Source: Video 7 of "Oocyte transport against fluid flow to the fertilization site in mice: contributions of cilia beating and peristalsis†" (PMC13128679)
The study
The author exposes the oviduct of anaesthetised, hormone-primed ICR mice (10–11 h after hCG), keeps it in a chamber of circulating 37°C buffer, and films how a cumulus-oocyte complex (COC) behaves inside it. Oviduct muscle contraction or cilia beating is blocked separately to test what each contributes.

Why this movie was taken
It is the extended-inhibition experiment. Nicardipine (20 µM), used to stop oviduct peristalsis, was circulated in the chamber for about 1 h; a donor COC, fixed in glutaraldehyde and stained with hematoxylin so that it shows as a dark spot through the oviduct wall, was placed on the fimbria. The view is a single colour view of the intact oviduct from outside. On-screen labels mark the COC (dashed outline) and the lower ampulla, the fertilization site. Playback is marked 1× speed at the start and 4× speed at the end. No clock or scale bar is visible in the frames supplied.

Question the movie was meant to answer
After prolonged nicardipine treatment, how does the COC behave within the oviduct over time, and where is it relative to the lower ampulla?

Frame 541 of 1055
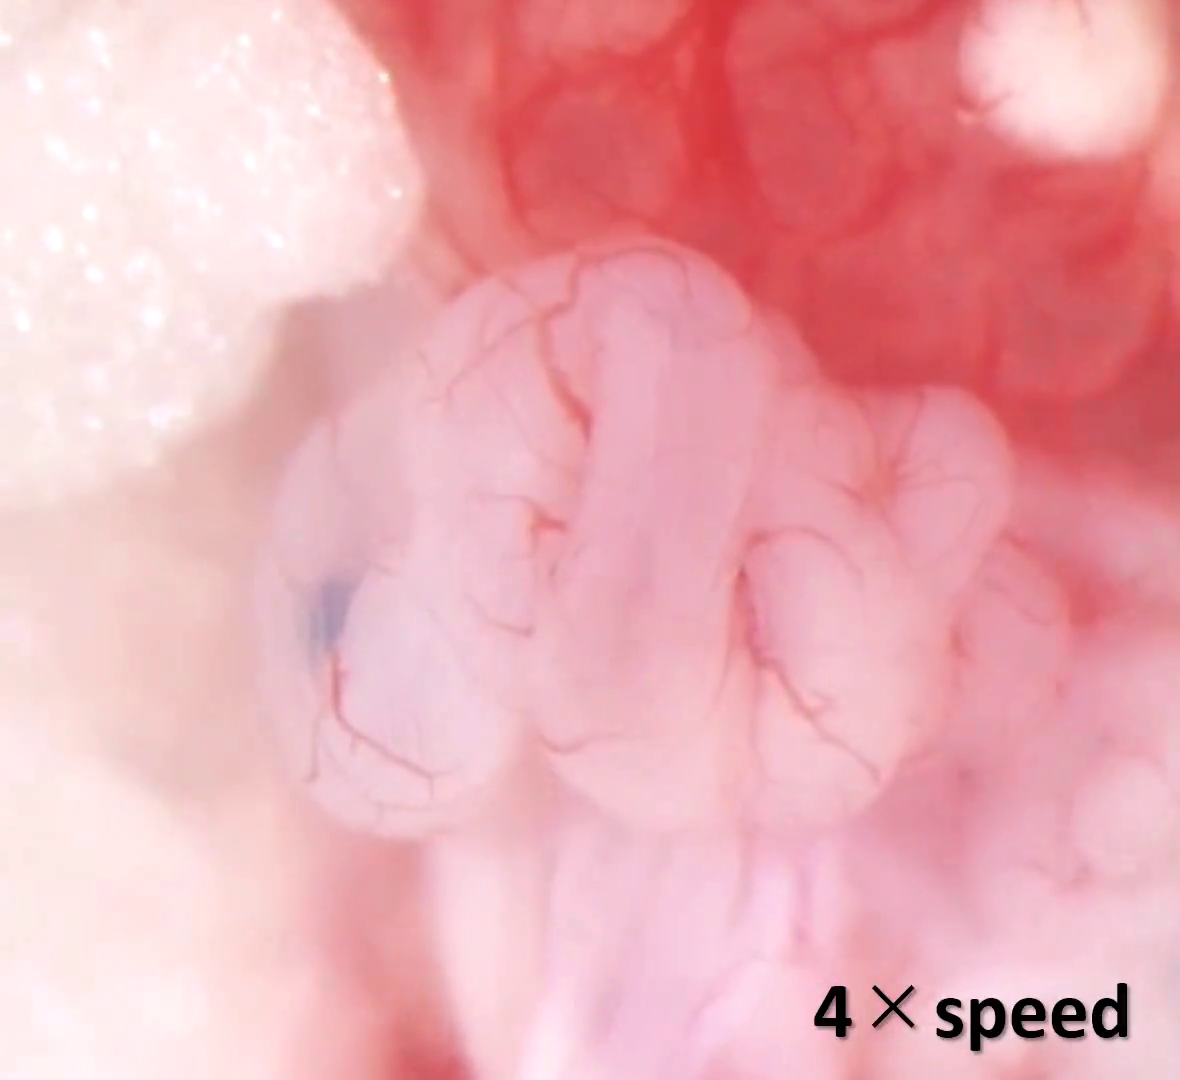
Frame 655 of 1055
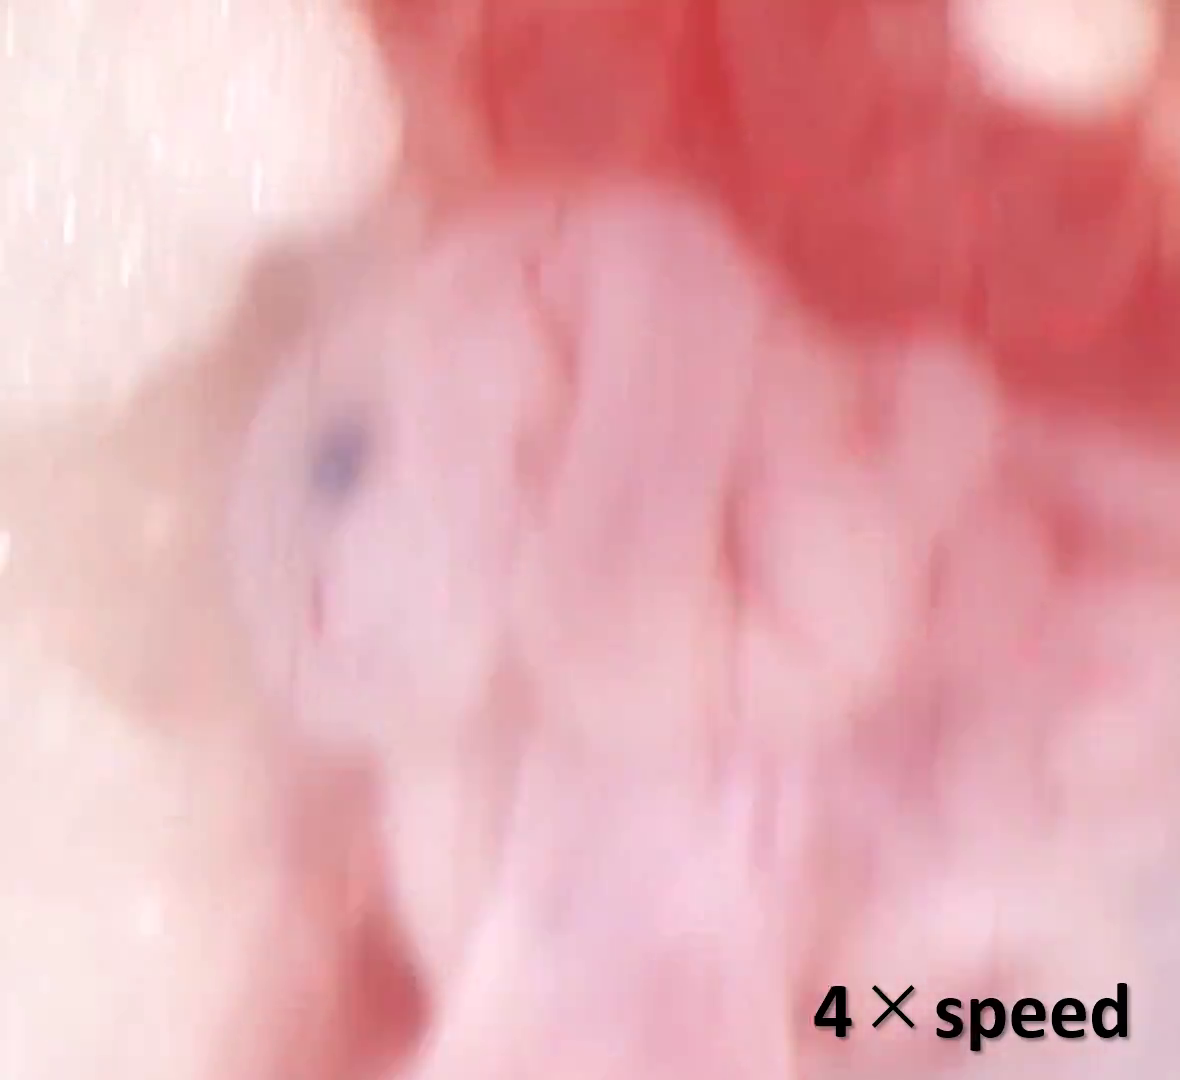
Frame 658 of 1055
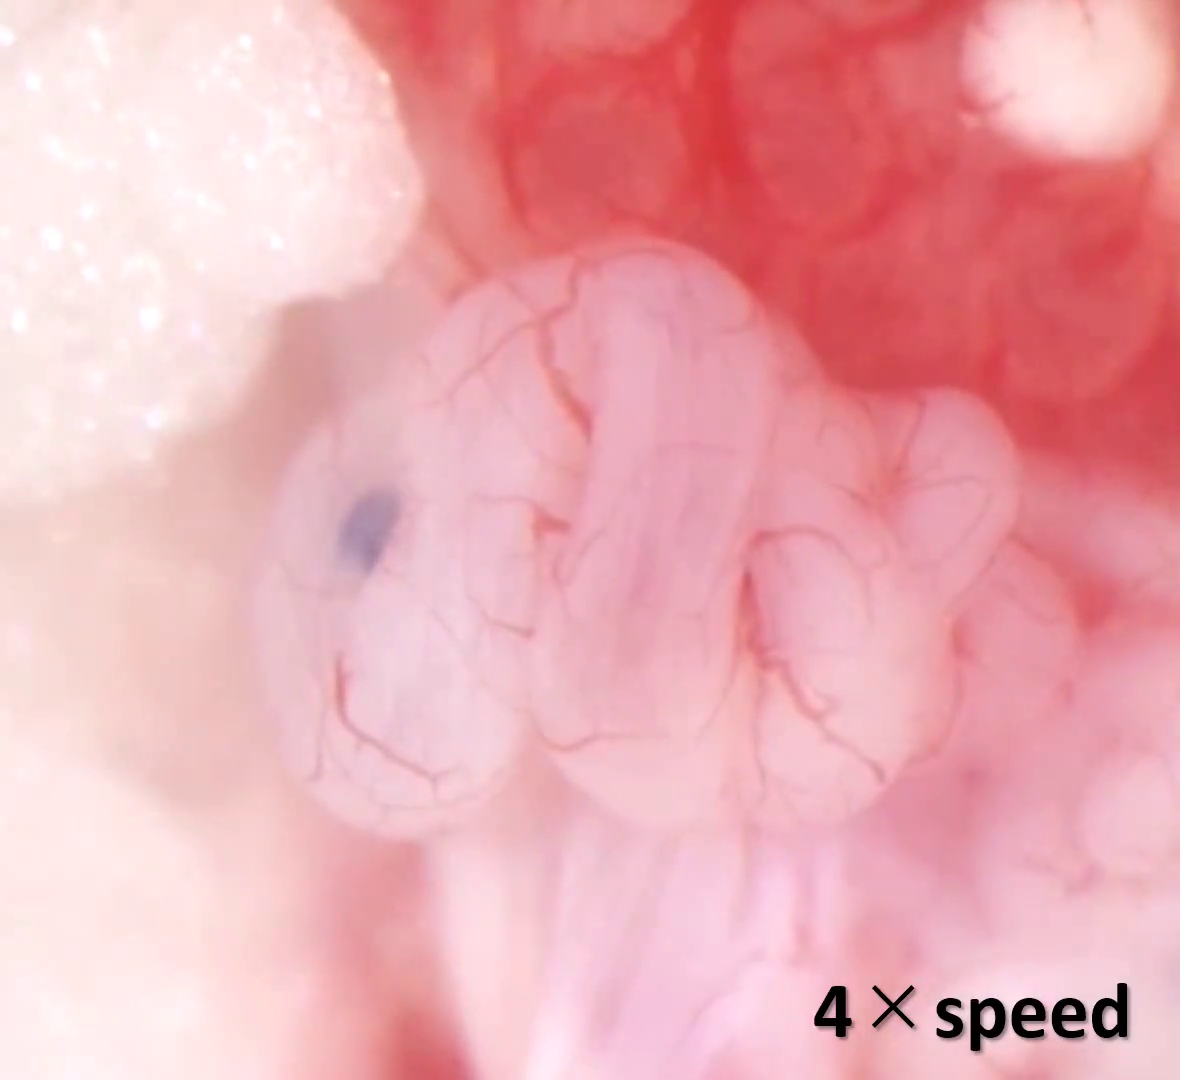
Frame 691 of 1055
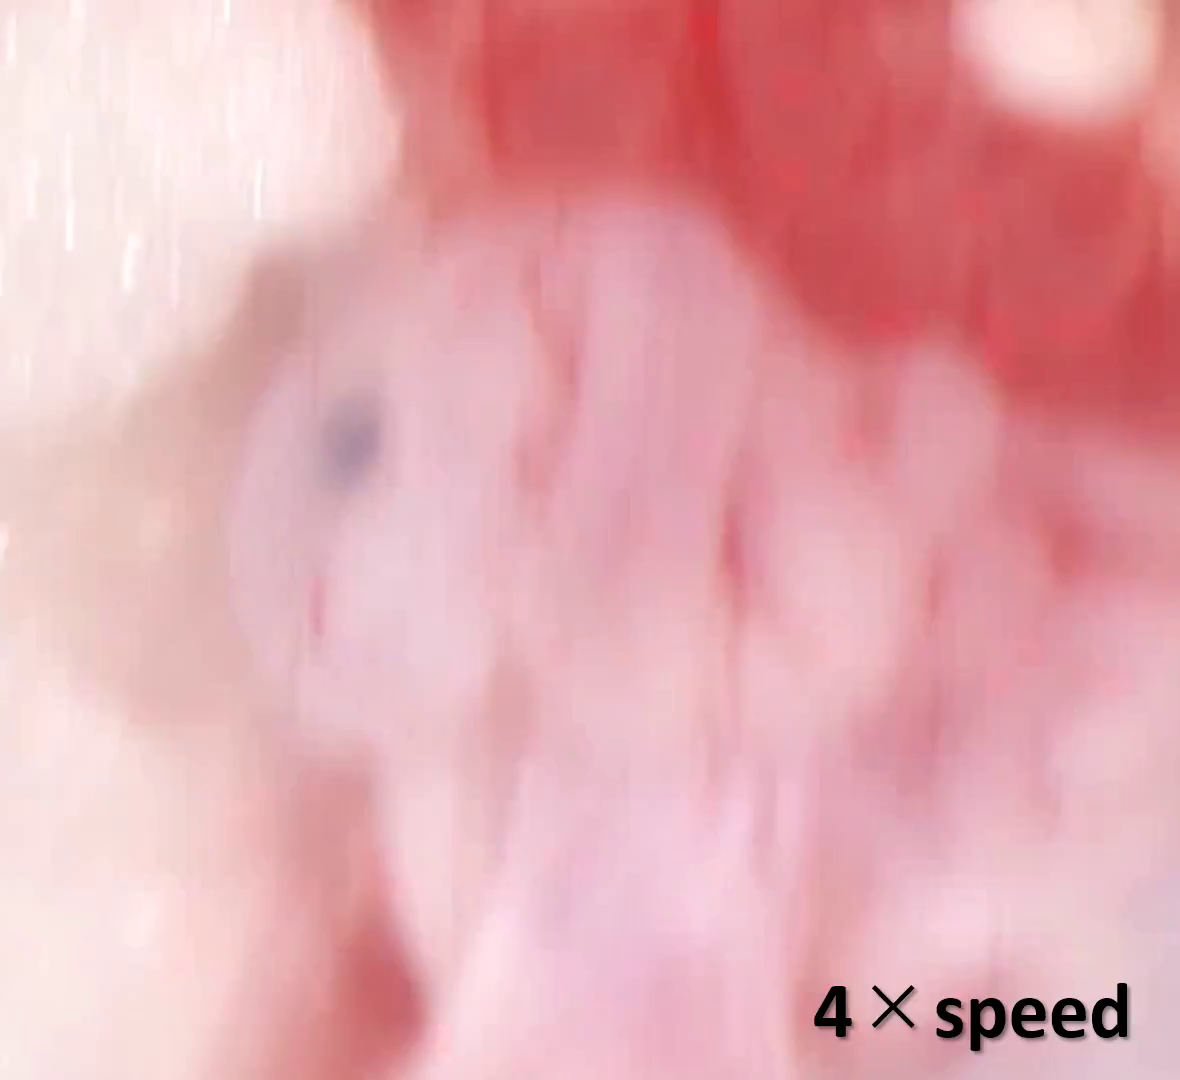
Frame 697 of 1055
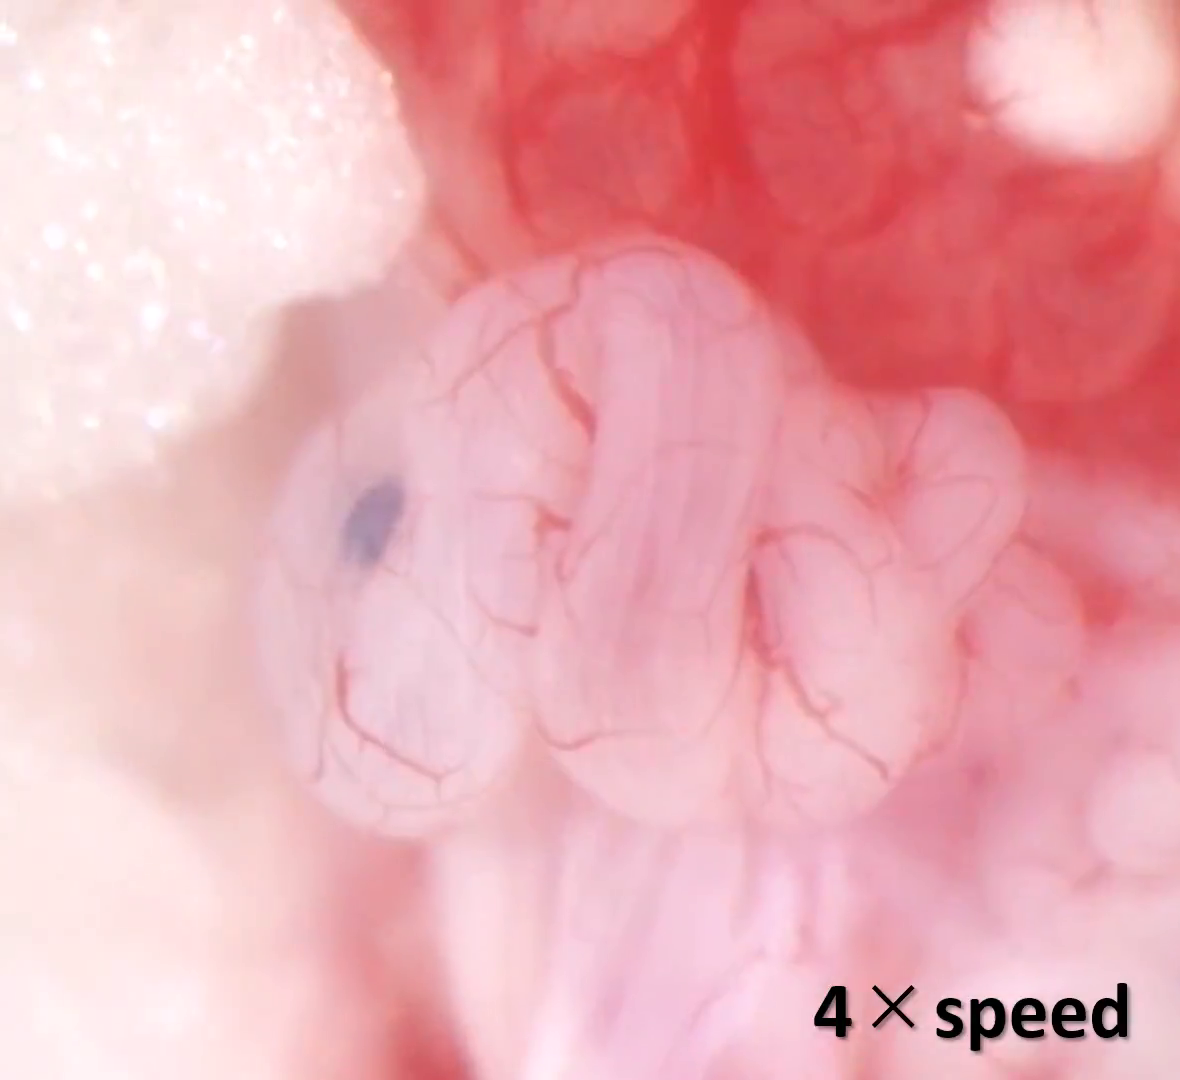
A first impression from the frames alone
The COC turns back twice at the same point and pauses repeatedly just short of it. The COC reaches nearly the same farthest point at about 560-572 and 963-976, and turns back both times. It also holds a little short of it for a long stretch (783-829 and beyond). Random drift would not favour the same positions. Inference: a bend, narrow gap between folds or change in ciliary orientation forms a barrier, or traction and opposing flow balance there. In other mouse work a balance of cilia and flow was modelled at the ampullary-isthmic junction; here the stop lies before the labelled lower ampulla. Two turning events are few.

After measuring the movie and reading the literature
Stalled egg mass turns back twice before bend
In one mouse oviduct whose muscle had been silenced for an hour, a stained egg mass wandered to and fro, and two of its six forward moves ended at the same apparent spot; it was partly hidden from view there and the other four moves ended elsewhere, so the movie does not show a fixed barrier.

The tests that would decide this, several COCs or beads in one oviduct and imaging in depth, cannot be run from the files. What follows concerns one cumulus-oocyte complex (COC) in one oviduct over two minutes.

The first reader saw the COC, in an oviduct without peristalsis for about an hour, turn back twice at one point and pause repeatedly just short of it. I registered each frame to the vessels on its coil and tracked it. The two turns are there: farthest positions near frames 560 and 966 differ by about 1 px, with a 146 px retreat between them. One long hold is there: frames 783-870, about 13 s, SD 1.7 px, some 53 px short. The wall does not move with the COC.

Three results count against a single barrier. Of six forward peaks only two end there; four turn elsewhere. The COC fades towards the turn, its area nearly halving and its summed darkness falling to about a third, and it is more hidden on the first visit than the second; equal apparent end-points may partly be a limit of view. Eight pauses are spread along the track, with no excess of close pairs.

Three results count for preferred places. Three of the eight pauses lie within about 6 px, and the pair test is weak. The fullest position bin holds 20% of the time, rare under simulated drift (P=0.01), though the long hold supplies much of it. Drift also gives peaks this close in only 4.6% of runs, and never so flat a hold. Uniform drift is thus rejected; irregular sticking is not.

The only other movie tracked, after short nicardipine, shows no backing up before its bend and is fastest just after it. It does slow twice, most strongly before a later coil crossing where it also fades. It is a different oviduct.

The paper plots this movie in Fig 5C, where the humps, dip and flat stretch are visible. Its text reports failure to progress in two of six oviducts and explains it by a dilated lumen in which about half the COC surface loses contact with folds; draining let the COC resume, data not shown. That favours weak traction but does not exclude a barrier that distension creates. The cilia-flow balance modelled for the ampullary-isthmic junction concerns another place, and flow was not measured here.

Seen: two matching turns and one hold. Undecided: repeated pausing at one site. Untested: any cause. It is a detail of a published trace.

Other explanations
1) Local barrier at the entrance to the bend (kink, fold, ciliary change or distended neighbouring wall), about 20%. For: 2 equal end-points; a long hold short of them; three pauses within about 6 px and an over-full position bin; teardrop outline against the pale lobe. Against: 4 of 6 forward peaks turn elsewhere; pauses not clustered by the pair test, which is weak; the Video 4 COC rounds a comparable bend without backing up and is fastest just after it (28.9 px/s), in a different oviduct after shorter treatment.
2) Visibility limit makes the end-points look equal, about 15% as main cause and likely contributory. For: area and darkness fall steeply there and differ between the two visits; in Video 4 the tracker signal also falls at a coil crossing. Against: the mean trailing edge is 601.3 px both times at the adaptive threshold, but its maximum differs by 4-9 px at fixed thresholds. It does not explain the hold.
3) Balance of ciliary traction and opposing flow at one place, about 5%. For: modelled at the AIJ. Against: flow not measured; does not by itself explain a 146 px retreat.
4) Camera motion, breathing, splice or residual contraction, about 2%: coil registration and coil-ampulla stability argue against it.

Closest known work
PMC13128679 (source, opened): nearest; the same movie, plotted in Fig 5C and explained by lost contact with folds. Left as new: the coincidence of 2 of 6 forward peaks and the measured hold, neither discussed in its text. PMC7902839 (Adgrd1, opened as passages): COC arrest at the ampullary-isthmic junction modelled as a balance of cilia and opposing flow; same idea, but physiological, at another place and for hours. PMC4538602 (in vivo optical imaging of oviduct cilia; search summary only, not opened): a method that could map cilia here. My searches found no openly licensed paper on repeated COC turn-back in the upper ampulla; the search is limited.

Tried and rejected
Stage drift, breathing and coil motion as the source of the track. Threshold choice as the source of equal end-points: centroids agree at four thresholds, but thresholding cannot remove occlusion. Clustering of pauses by a pair test: not found, low power. Uniform AR(4) drift as a complete account: rejected by the hold, weakly disfavoured by the peaks and the fullest bin. Video 4's path-projected backtrack (0.9 px) not relied on, since the path comes from the same track; y before the bend was used. The first tracking script gave no output and was rewritten at half resolution. Corrected from my first draft: Video 4's slowest stretch is late, not before the bend, and the fullest-bin result and the four other turning points had been left out.

